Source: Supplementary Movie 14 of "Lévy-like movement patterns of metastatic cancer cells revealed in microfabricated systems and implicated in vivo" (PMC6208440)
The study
The authors follow single metastatic and non-metastatic cancer cells on narrow adhesive lines, where movement is close to one-dimensional, and analyse how long each cell keeps going one way before it reverses. They also film tumours in mice and test inhibitors of actin regulators.

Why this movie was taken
It is one of three long recordings (Movies 13-15) of untreated MDA-MB-231 cells, a highly invasive human breast cancer line, made to follow individual cells longer than the standard 16 h films. Cells are on laminin-coated, 20 µm wide micropatterned lines, with no chemoattractant gradient. They are labelled with Cell Tracker Green CMFDA, a dye for whole cells, but shown here in blue. Confocal microscope, 10X objective. One panel, one horizontal track. A line drawn in the movie appears to be the tracked path; the bar labelled Velocity X runs from -0.136 (blue) to 0.080 (red), units not printed, and probably colours this line. One frame every 5 min; the printed clock (h:min:s) runs from 0:00:00 to 37:45:00. Scale bar 50 µm.

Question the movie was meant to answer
How does a single cell move along the line over many hours, and when and how often does it change direction?

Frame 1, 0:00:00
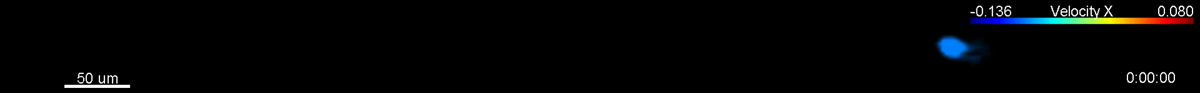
A single MDA-MB-231 breast cancer cell sits on a laminin strip about as wide as the cell itself, so it can do little except go one way, go the other, or pause. In migrating cells generally, Rac and Arp2/3 drive branched actin growth that pushes out the front, integrins grip the laminin, and RhoA and myosin II contract the rear and release it. Front and rear signals tend to suppress each other, which keeps a cell polarized. With no chemoattractant gradient, the cell has to choose its direction internally, and a reversal means dismantling one front and building another at the opposite end. The recording tests how long each polarity lasts over nearly 38 hours.

At the start the cell is already asymmetric. CMFDA fills the cytoplasm, so the bright compact body, roughly 20 µm long, marks the thick part of the cell, while faint forked extensions of thin cytoplasm reach some 15 µm from one side, toward the nearer end of the filmed strip. These could be a retracting tail, which would put the front on the other side, facing the long empty stretch, or they could be exploratory protrusions. One frame cannot separate these, and no path has been drawn yet. No neighbouring cell is visible.

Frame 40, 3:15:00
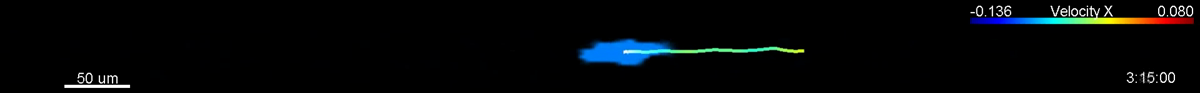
The cell has kept one polarity for nearly three hours, after reversing almost at once. The path shows a short initial run of about 10 µm toward the near end, in the direction of the forked extensions. By 0:30 the cell had turned, with faint thin cytoplasm now spreading on the opposite side. Those first extensions were therefore more likely a leading edge, not the retracting tail I allowed for.

Since 0:30 the cell has travelled roughly 230 µm, averaging about 1.4 µm/min. Its pace varies, with the fastest stretch between 2:10 and 2:40, but no further reversal is seen. The thin front lies ahead of the body through 2:10, as expected if Rac-driven actin growth probably stays at that end while myosin contraction pulls up the rear. With no gradient, the persistence is presumably self-sustained.

By 3:15 the cell spans about 70 µm with a tapered trailing end, perhaps because rear release lags; a brighter display from 2:40 may exaggerate its size by revealing thin cytoplasm.

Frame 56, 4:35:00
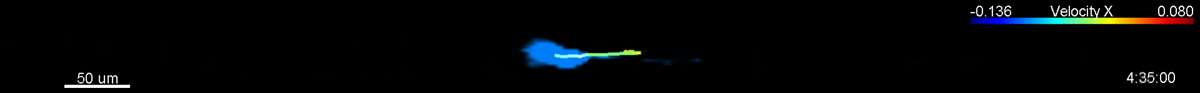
The cell pauses, loses its clear front and rear, then recovers the same polarity. From about 3:15 to 3:55 the body stops advancing and the path doubles back by roughly 10 µm, a brief back-step that does not become a sustained reversal. Both ends extend meanwhile, stretching the cell to about 100 µm by 3:30, so the elongation is real and not just the display. Two competing protrusions, probably each with its own Rac activity and pulling against each other, would explain the stall. The leading side withdraws by about 20 µm by 3:55.

By 4:10 that same side leads again. The cell rebuilds a broad, strip-wide front and a tapered rear, and covers about 50 µm in 40 min, close to its earlier pace. A thin strand stays near where the opposite end had reached, probably a retraction fibre still attached to laminin. The polarity bias thus outlasted the stall, perhaps through retained microtubule or adhesion asymmetry.

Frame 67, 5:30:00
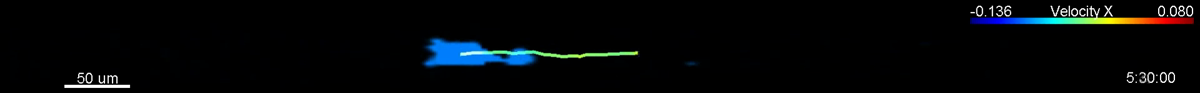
The cell surges as its rear lets go, then slows as a new extension grows out behind it. Polarity holds throughout, and the path shows no reversal. From 4:35 to 5:00 the cell covers about 50 µm, speeding up to roughly 3 µm/min at the end. By 4:55 the tapered rear has been drawn in, leaving a compact, strip-wide cell about 40 µm long. Actomyosin contraction and loss of rear adhesions would explain this, with the release adding to the push from the front. A faint remnant remains on the laminin, supporting the earlier retraction-fibre reading.

After 5:00 the pace drops to about 0.5–0.8 µm/min. The front still advances, but a thin process lengthens rearward by about 14 µm from 5:10 and swells into a lobe by 5:30, stretching the cell to about 85 µm. Because its tip moves backward, it is probably a protrusion rather than a stuck tail, and so perhaps a second front competing as in the 3:15–3:55 stall. The outcome is still open.

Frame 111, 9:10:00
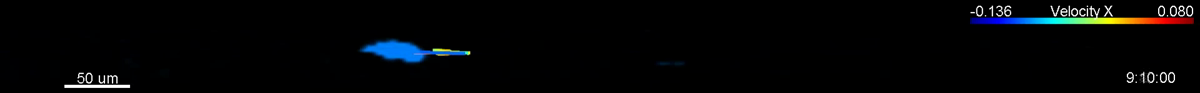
The cell switches from persistent travel to a long tug-of-war between its two ends, broken late by one abrupt jump in its old direction. The rear lobe from 5:30 withdraws by 6:05 without taking over, but from 6:20 the body drifts back by about 40 µm and then turns repeatedly within about 50 µm, so these are short reversals with almost no net progress. From about 8:00 cytoplasm repeatedly gathers into a lobe at each end, joined by a thin waist, and by 8:20 the cell spans about 150 µm. Two adhesive, probably Rac-driven fronts, neither suppressing the other, would explain this. MDA-MB-231 cells on fibronectin lanes show a similar spread state, with protrusions oscillating at both ends [PMC11062138].

By 9:10 the rear has let go, withdrawing about 50 µm in 5 min and leaving a compact cell of about 55 µm, mostly on ground the forward lobe had already reached. The tracked centre jumps about 50 µm in the same interval, partly because the lost rear lobe no longer weights it. Stored tension and myosin contraction probably drove this recoil, so it isn't evidence of faster protrusion.

The remnant shed after the 3:15–3:55 stall stays within the same 30 µm of strip. Its bright beads shift along that stretch without leaving it, as expected of a fibre still held to the laminin.

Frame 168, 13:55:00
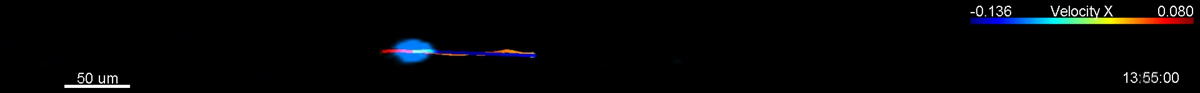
The cell goes from stalled competition between its ends to full back-and-forth travel, and it turns in more than one way. It extends the run begun around 9:10 for about 125 µm, so recoil was only part of that advance. It then reverses near 10:15, 11:35, 12:10 and 13:40, with runs of about 80–170 µm between turns, and ends only about 15 µm from its 9:10 position.

At the first turn the rear spreads backward until the cell spans about 80 µm, and the old front then withdraws about 50 µm in the 5 min before 10:45. At 11:35 and 12:10 the cell is compact, about 35–50 µm long, and turns without visible stretching, so Rac-driven protrusion and the myosin-rich rear probably swap ends there without a contest.

The 13:40 turn is a contest that the front loses. The tail thins to a thread by 13:15, and its far end swells into a broad fan by 13:35 while the front still pushes on, so the cell spans about 110 µm. By 13:45 the front has let go and the whole body has jumped about 73 µm, onto the ground held by the fan. That is far faster than crawling, so the likely cause is recoil: myosin contraction pulls the body along the thread once front adhesions fail. The rear protrusion had therefore gripped before the body turned, and it became the new front.

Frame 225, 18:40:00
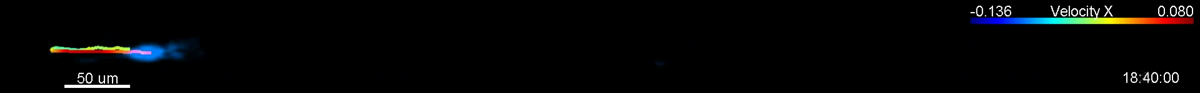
The cell resumes long travel in the direction it took early in the recording, then swaps front and rear. From 13:55 until about 18:00 it gains about 280 µm, at roughly 1.8 µm/min at first. Two short reversals of about 35 µm interrupt the run, ending at 15:15 and 16:20. Each begins with a forked, thin protrusion growing out of the rear. The front then withdraws by about 40 µm and the body follows it back. Thin cytoplasm soon reaches out on the original side again, and the body returns about 30 µm within 5 min. The front was thus lost and rebuilt rather than kept, so the cell probably holds a directional bias, perhaps in its microtubules or adhesions, that outlasts any one Rac-driven protrusion.

By 17:50 a forked front reaches about 40 µm ahead, close to the edge of the filmed field. The cell stalls from 17:55 to 18:05. The front then withdraws about 50 µm in 10 min as thin extensions appear at the former rear, and the body covers about 75 µm by 18:40. Rac-driven actin growth has probably moved to that end. An unseen barrier or the end of the strip could have triggered this, but a spontaneous switch is equally possible.

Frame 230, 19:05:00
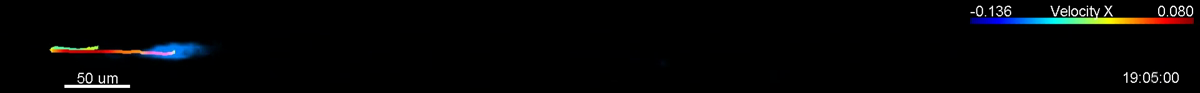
The cell keeps its new polarity but slows almost to a halt, with no second reversal. The body moves about 12 µm from 18:40 to 18:45 (roughly 2.3 µm/min) and about 5 µm in the next 5 min, then barely advances through 19:05. The leading tip gains about 10 µm by 18:50 and stops too, so the slowdown reflects a stalled front as well as a stalled body.

Before the stall, the forked extensions fill with thicker cytoplasm and become a continuous front as the body moves up into them. The new front was therefore adhesive enough to be followed, supporting the front–rear swap inferred at 18:40. Meanwhile, the rear draws out into a taper that hardly moves after 18:50. Slow rear release could be holding the cell back, or Rac-driven actin growth may have paused; these frames cannot separate the two. Unlike the 3:15–3:55 stall, no competing protrusion grows from the rear, so a tug-of-war is less likely here.

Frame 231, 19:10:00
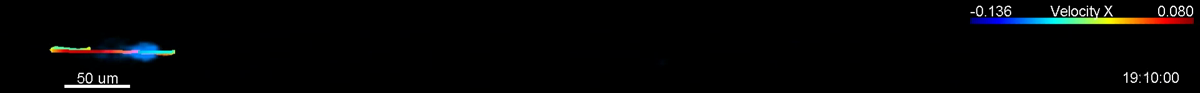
The cell loses its grip at the stalled front and snaps back toward its tail. In 5 min the leading edge withdraws by roughly 40 µm and the body jumps back about 25 µm, about 5 µm/min, well above its usual travelling pace.

Such speed suits recoil better than crawling: front adhesions probably failed while the rear stayed anchored, so stored tension and myosin contraction pulled the body toward it. This favours slow rear release over a simple pause in Rac-driven actin growth as the cause of the stall.

Thin cytoplasm now spreads as a forked fan across the strip, reaching about 35–40 µm beyond the tapered tail seen at 19:05. Its width and fork make a new protrusion more likely than body cytoplasm filling a thin tail, so my dismissal of a tug-of-war was premature. The sequence resembles the snap at 13:45, when the body also jumped toward a protrusion at its rear. There the fan was visible before the front failed, whereas here both appear within one interval, so their order is unknown. Polarity has at least been interrupted, but whether this back-step becomes a lasting reversal is still open.

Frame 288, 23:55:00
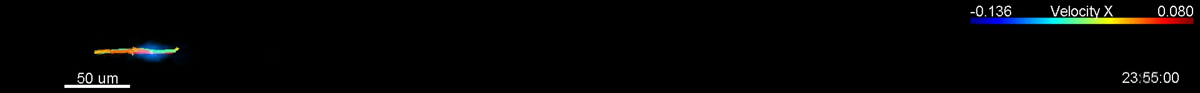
The 19:10 back-step does become a true reversal, and the cell then shuttles back and forth, with almost no net progress in nearly five hours. After 19:10 the body goes about 45 µm further toward the nearby edge of the field, so recoil alone can't explain it. It turns at about 19:55, 20:45, 21:35, 22:50 and 23:25, with a brief 30 µm excursion out and back between 21:35 and 21:55. Most crossings cover roughly 60–70 µm.

The crossings are uneven. Before several of the fastest steps, as at 20:05 and 22:40, a thin fan reaches 20–40 µm from the end that will lead, and the body then hops 25–30 µm toward it within 5 min. Rac-driven protrusion and adhesion probably claim ground at one end first, and myosin contraction then pulls the body over once the other end lets go. Neither end stays dominant for long.

The cell has already crossed beyond both turning zones, arguing against a fixed barrier. Matrix deposited by the cell can confine epithelial cells on lines and make them oscillate [PMC8257581]. Here, however, the cell had already travelled the strip well beyond its outer turning points, so the edge of its own footprint does not readily explain those turns. An internal polarity oscillation is a likelier guess.

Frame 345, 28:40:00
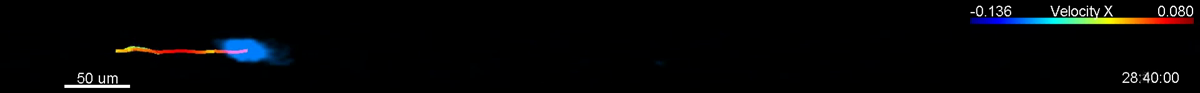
The cell goes on shuttling for about four more hours, then breaks out in one sustained run away from the nearby edge of the field. Until about 27:35 the body keeps turning within roughly 60 µm. Thin protrusions alternate between its ends: on the far side at 24:40 and 26:45, on the edge-facing side around 25:20, 26:30 and 27:30, and on both at once at 26:05. The edge-facing ones tend to last longer, but neither end keeps control, so competing fronts rather than one favoured end probably drive these turns.

The breakout starts as one more contest. At 27:55 the cell carries a thin process on the edge-facing side and a broader fan on the far side. By 28:00 the edge-facing process has withdrawn about 25 µm and the body is moving onto the fan. The cell gains about 95 µm by 28:40, at just over 3 µm/min in its fastest part. A strip-wide body about 35 µm long now carries thin cytoplasm some 15–20 µm ahead. Rac-driven protrusion has probably settled at this end while the rear releases cleanly.

The cell ends about 40 µm beyond its recent outer turning points, but on ground it had already crossed on the way in. This therefore says little about confinement by deposited matrix, and a polarity oscillation that finally stabilized fits.

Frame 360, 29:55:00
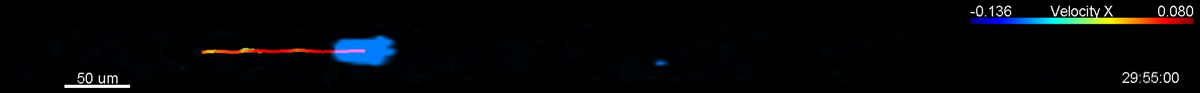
The cell consolidates its breakout, keeping the same overall polarity for another 75 min and gaining roughly 90 µm in two stretch-and-release cycles. Until 29:00 the front advances about 17 µm while the rear hardly moves, stretching the cell to about 70 µm. From 29:00 to 29:15 the rear then spreads backward by about 20 µm as a forked lobe, while the front thins to a thread and the body slips back. By 29:20 the rear lobe has withdrawn, leaving the body less than 10 µm behind its earlier position and the thread some 25 µm ahead. The body then covers about 36 µm in 10 min, moving over the ground that thread had reached. A rear protrusion thus came close to reversing the cell, but the old front probably kept some grip and was reused rather than rebuilt.

From 29:30 to 29:40 the body stalls as the front extends and the rear spreads about 15 µm backward, perhaps a weaker competing protrusion. It fails to take over: by 29:55 the rear is in, the cell is compact and strip-wide, and it has gained another 50 µm. Rac-driven extension, then myosin contraction and rear release, would explain these bursts. The clean rear release at 29:55 supports the polarity settling I suggested at 28:40.

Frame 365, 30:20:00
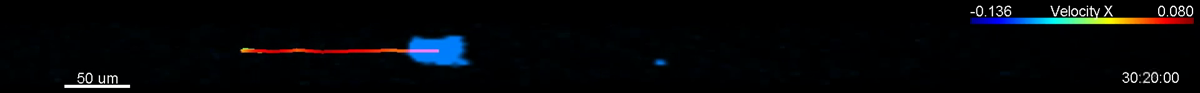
The cell keeps its polarity and moves more smoothly, gaining about 56 µm in 25 min (roughly 2.2 µm/min) with no pause or back-step. The front advances in every interval, and cell length stays near 45 µm except for a brief stretch to about 55 µm. Front and rear are thus better coupled than in the 70 µm stretch-and-release cycle before 29:20, probably because rear adhesions give way before much tension builds.

The pace still alternates, from about 3 µm/min down to 1 µm/min. The clearest cycle comes late: at 30:15 one side of the rear tapers about 5 µm backward, then the whole rear comes in by some 24 µm by 30:20 as the body moves 16 µm. Myosin contraction and adhesion release would explain this.

The front changes from blunt-pointed to two lobes along the strip's edges by 30:15, suggesting that Rac-driven protrusion or adhesion is now strongest there. The run crosses ground the cell already travelled in the first 15 hours, so its smoothness cannot show whether deposited matrix had confined the cell. Epithelial cells in fact move more persistently on lines that other cells have conditioned [PMC8257581].

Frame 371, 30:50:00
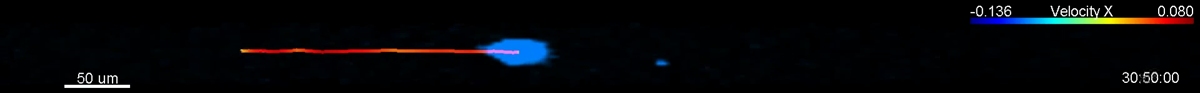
The cell keeps its polarity and gains about 60 µm in 30 min (roughly 2 µm/min), but its rear begins to work in cycles. Until 30:35 front and rear advance together, the cell stays 40–50 µm long, and the body moves at 2–3 µm/min. By 30:40 the rear tapers about 8 µm backward while the front still gains 10 µm, stretching the cell to about 60 µm. The rear then comes in by some 25 µm within 5 min, as the body moves 15 µm.

By 30:50 a thin rear taper has formed again, and this time the front barely advances. The coupling I described at 30:20 is therefore only intermittent. The taper could be a weak rear protrusion, or cytoplasm filling a thin tail; its growth also shifts the tracked centre backward, exaggerating the slowdown. Myosin contraction and adhesion release probably ended the first episode.

The foremost point shifts from one strip edge to the other and back, so Rac-driven protrusion probably relocates within a persistent front.

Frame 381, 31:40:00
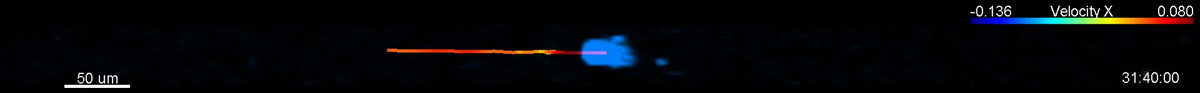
The cell keeps its direction but goes through its strongest stretch-and-release cycle of this run. The rear taper from 30:50 is drawn in by 31:00, as the body gains about 17 µm. Over the next 30 min the body advances only about 11 µm, while the front gains nearly 30 µm. From 31:15 to 31:30 thin cytoplasm also extends about 13 µm behind, leaving the cell some 90 µm long. Both ends probably adhere and pull against each other, with a weak rear protrusion opposing the front.

The front narrows to a thin process along one strip edge by 31:25, which thickens and begins to spread across the strip by 31:30. Rac-driven actin growth and new adhesions probably strengthened it. By 31:40 the rear has come in by almost 70 µm and the front has gained another 20 µm. The tracked centre jumps about 38 µm, partly because the lost tail no longer weights it backward. Myosin contraction and failed rear adhesions would explain this: the established front apparently held, so the tension was resolved forward, unlike at 19:10.

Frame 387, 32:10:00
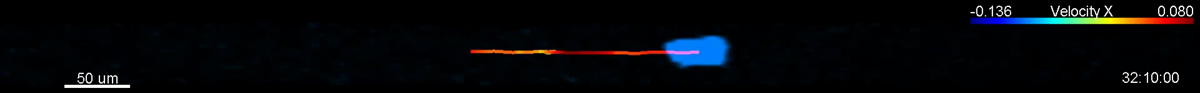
The cell returns to smooth, well-coupled travel in the same direction after its big release, gaining about 70 µm in 30 min (roughly 2.4 µm/min) with no pause or back-step. The front advances in every interval and the rear never extends backward, so the opposing rear protrusion I suggested at 31:40 has not returned.

The pace alternates between about 1.6 and 3.7 µm/min, mainly because the rear lags and then catches up. By 31:55 the cell is stretched to about 55 µm; in the next 5 min the rear comes in by some 20 µm and the body moves 18 µm. Adhesions here probably fail before much tension builds, letting myosin contraction work in small steps.

On the way the cell meets its own debris. A small bright spot ahead stays put until the front reaches it at about 31:50, near the strip edge where a lobe leads by 31:55. It lies where the cell left part of its tail after the 3:15–3:55 stall, so it is most likely that remnant, still anchored about 28 hours later although very faint for much of the time between. It is no longer distinct once the cell covers it, so the cell may have taken it up or be dragging it along. By 32:10 the front is blunt and strip-wide again.

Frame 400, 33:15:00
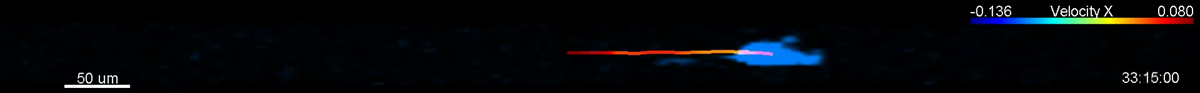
The cell keeps its direction but falls back into a stretch-and-release cycle, gaining only about 57 µm in 65 min. Until 32:40 a broad, strip-wide front leads and the body moves about 1.3 µm/min, already slower than before. The rear clears the place where the old remnant lay without leaving it behind, so the cell probably picked it up. From 32:40 to 33:05 the body nearly halts, while the front reaches some 20 µm further. The rear meanwhile spreads about 17 µm backward as a forked lobe by 32:45, then narrows to a tail along one strip edge, and at 32:55 the cell is nearly 100 µm long. A weak rear protrusion is therefore probably opposing a front that keeps growing. MDA-MB-231 cells on fibronectin lanes show a similar state, with a steadily moving front and an oscillating back protrusion [PMC11062138].

By 33:05 the front has narrowed along one strip edge and the main rear has begun to come in, leaving a thin strand. By 33:15 the rear has shortened further and the body has gained another 15 µm. Myosin contraction and adhesion failure probably freed it, more gradually than at 31:40. The strand, now barely connected if at all, reaches some 10–15 µm behind the earlier tail tip, so it could be the end of that rear protrusion or a retraction fibre newly filled with cytoplasm. A second lobe along the opposite strip edge suggests the front is broadening again.

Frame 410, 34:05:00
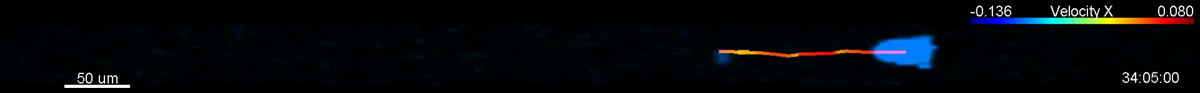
The cell completes the release begun at 33:15 and returns to brisk travel in the same direction, gaining about 100 µm in 50 min (roughly 2 µm/min) with no reversal. The front advances at 1–2 µm/min on average, while the rear follows more unevenly. The body pauses from 33:25 to 33:30, then gains about 26 µm in 10 min. By 33:50 the rear has lagged again, leaving the cell over 70 µm long, but it comes in by some 30 µm in the next 5 min. Myosin contraction and adhesion failure probably drive this release, a milder cycle than the one before 33:15.

The front rebroadens as suggested: lobes along the two strip edges alternate in the lead, and by 34:05 it is strip-wide with a compact, rounded rear. Rac-driven protrusion probably shifts within one stable front.

The trailing strand breaks into two beads by 33:30, so it was probably tail material rather than an active rear protrusion. From 33:30 to 33:55 the rearmost bead moves nearly 60 µm after the cell, at about the cell's own pace (2.3 µm/min), and becomes the only one visible. It was therefore probably towed by a tether too thin to see, perhaps collecting the other bead on the way. By 34:05 it has stopped and lies over 100 µm behind, so the tether has probably given way.

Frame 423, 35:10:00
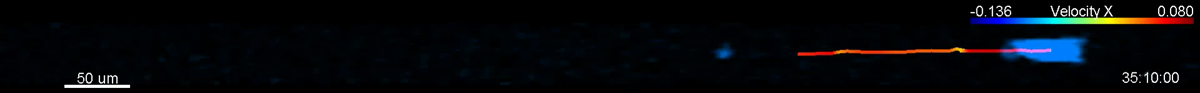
The cell holds its direction through another stretch-and-release cycle, gaining about 110 µm in 65 min (1.7 µm/min) without a sustained reversal. Until 34:25 the body moves about 2 µm/min as a tail lengthens along one strip edge. By 34:40 the body has gained only about 5 µm more, while the front has reached some 24 µm further and the rear about 7 µm backward, leaving a narrow cell about 90 µm long. Rac-driven protrusion probably continues against a rear that adheres or weakly protrudes.

The rear then comes in by about 50 µm within 10 min, and the body gains 32 µm. The front holds and advances, so myosin contraction and adhesion failure again resolve the tension forward. Two strip-wide lobes joined by a waist at 34:50 are probably cytoplasm gathered from the tail; they merge by 35:00, ruling out division.

By 35:10 the rear lags again while the blunt front advances. The shed fragment now barely moves, so no effective tether remains.

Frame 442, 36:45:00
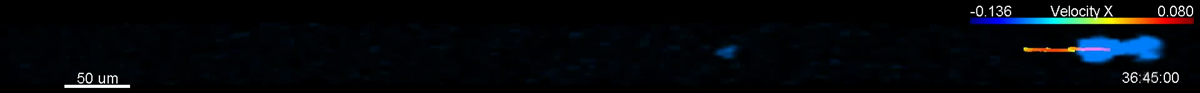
The cell nearly stalls for about 50 min, then resumes in the same direction through two stretch-and-release steps, gaining only about 45 µm in 95 min (roughly 0.5 µm/min). By 35:25 the front has reached some 25 µm further and the rear tapers slightly backward, stretching the cell to nearly 100 µm with no net body advance. The front then narrows to a thin process by 35:40 while the rear broadens, and the path doubles back by up to 20 µm before 36:15. Rac-driven protrusion probably weakened ahead as the rear gained adhesion, yet the forward process stays extended, so polarity wavers without reversing.

By 36:15 the rear has come in by roughly 27 µm, leaving the body about 18 µm beyond its stalled position. After another stretch to nearly 100 µm by 36:30, the rear shortens by some 45 µm by 36:45, probably through myosin contraction and adhesion failure. The two lobes joined by a waist resemble the 34:50 shape after rear release, so division need not be invoked.

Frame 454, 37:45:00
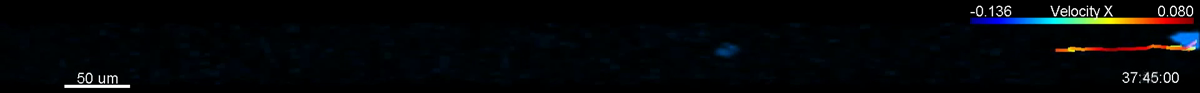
The cell finishes its breakout by crossing the edge of the filmed field, after one last contest between its ends. By 36:55 the two lobes merge into one compact, strip-wide body about 43 µm long. The rear has come in by nearly 40 µm and the front has gained about 18 µm. The merger supports gathered tail cytoplasm rather than division. The body moves about 3 µm/min until the front leaves view near 37:05.

From 37:05 to 37:35 thin cytoplasm reaches some 40 µm backward and thickens. Its tip moves rearward, so this is probably a Rac-driven rear protrusion, the longest of this run. The path's back-step is unreliable, because only the visible part of the cell is tracked. By 37:45 the rear has withdrawn by about 50 µm, and little of the cell remains in view. Myosin contraction and adhesion failure probably resolved the tension forward again.

The direction chosen after 27:50 has thus lasted nearly ten hours without a sustained reversal, after many hours of shuttling with no external gradient.

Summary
A migrating cell needs one protruding front and one contracting rear. Rac-driven actin growth and laminin adhesion probably build the front, and myosin contraction and adhesion failure release the rear. This movie shows CMFDA-labelled cytoplasm, not those molecules. The single MDA-MB-231 cell turned by 0:30, then ran one way for about five hours, recovering the same polarity after a stall at 3:15–3:55. From about 6:20 to 9:10 its ends competed, stretching it to about 150 µm with little net progress. Runs of 80–170 µm in alternating directions followed, ending in a 73 µm snap at 13:40–13:45, when the front let go and the body jumped to a protrusion at its rear. It then gained about 280 µm in its early direction, with two short reversals of about 35 µm, turned near 18:00, and snapped back at 19:10. Shuttling within about 60–70 µm lasted until 27:35. The cell then broke out the other way and held that direction for ten hours, covering roughly 800 µm before crossing the field's edge. Much of this run advanced by stretch and release: the front extended, the rear lagged or protruded weakly backward, then the rear let go.

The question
The movie answers this partly. How this cell moves is clear: persistent runs, stalls, back-steps and reversals, usually at 1–3 µm/min, with single 5 min jumps far above that. Outside the 6:20–9:10 contest, about 14 turns led to at least 40 µm of travel, near 0:20, 10:15, 11:35, 12:10, 13:40, 18:00, 19:05, 19:55, 20:45, 21:55, 22:50, 23:25, 24:50 and 26:35. Counting 30 µm moves adds about eight more, including the breakout turn at 27:35. Turns are clustered: long stretches at 0:30–6:20, 13:45–18:00 and after 27:35 contain no sustained reversal. The 13:40 and 13:45 frames show a turn by snapping, the 27:55–28:40 frames the breakout, and the 32:10 and 37:45 paths the persistence. Exact counts depend on the cut-off, the triggers for turning remain uncertain, and one cell, finally cut off by the field's edge, cannot give a population rate.

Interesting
First, strong stretching was resolved in either direction. The front failed at 13:45 and 19:10, but the rear failed at 9:10 and 31:40. At 13:45 the rear end had already spread into a fan before the front failed, so the end that grips better may decide whether tension causes a reversal or an advance. Other MDA-MB-231 cells on lanes also alternate between states with steady and oscillating protrusions [PMC11062138]. In the study's companion movies, a blebbistatin-treated cell ran the strip and turned only at its end, which fits a role for contraction in spontaneous turning, while a cell with Rac1 inhibited still made runs and turns, so Rac1 may not be essential for them. I am confident of the shape cycle, less of its cause. Traction force microscopy with labelled paxillin, plus mild myosin inhibition, would test it.

Second, the cell shuttled in a short zone for about eight hours, then persisted for ten. This could be a polarity oscillation that stabilized. Matrix left by the cell confines epithelial cells on lines [PMC8257581], but here the ground beyond the zone's outer edge had already been crossed, and most of the final run retraced it, so the run neither proves nor excludes an effect of deposits. The pattern is clear; the cause is a guess. A Rac biosensor, and replating cells on strips carrying labelled deposits, would separate these.

Third, the cell left tail material twice. A strand shed after the 3:15–3:55 stall was most likely still at the same place about 28 hours later, when the returning cell ran over it and no trace was left behind, so it may have been taken up. A second strand broke up after 33:15 and was towed nearly 60 µm before it was left, still visible at 37:45. I am fairly sure of the shedding and of the first remnant's identity, but not of its uptake, content or function. Membrane, mitochondrial and tetraspanin labels could show whether these are torn tails or migrasome-like structures.

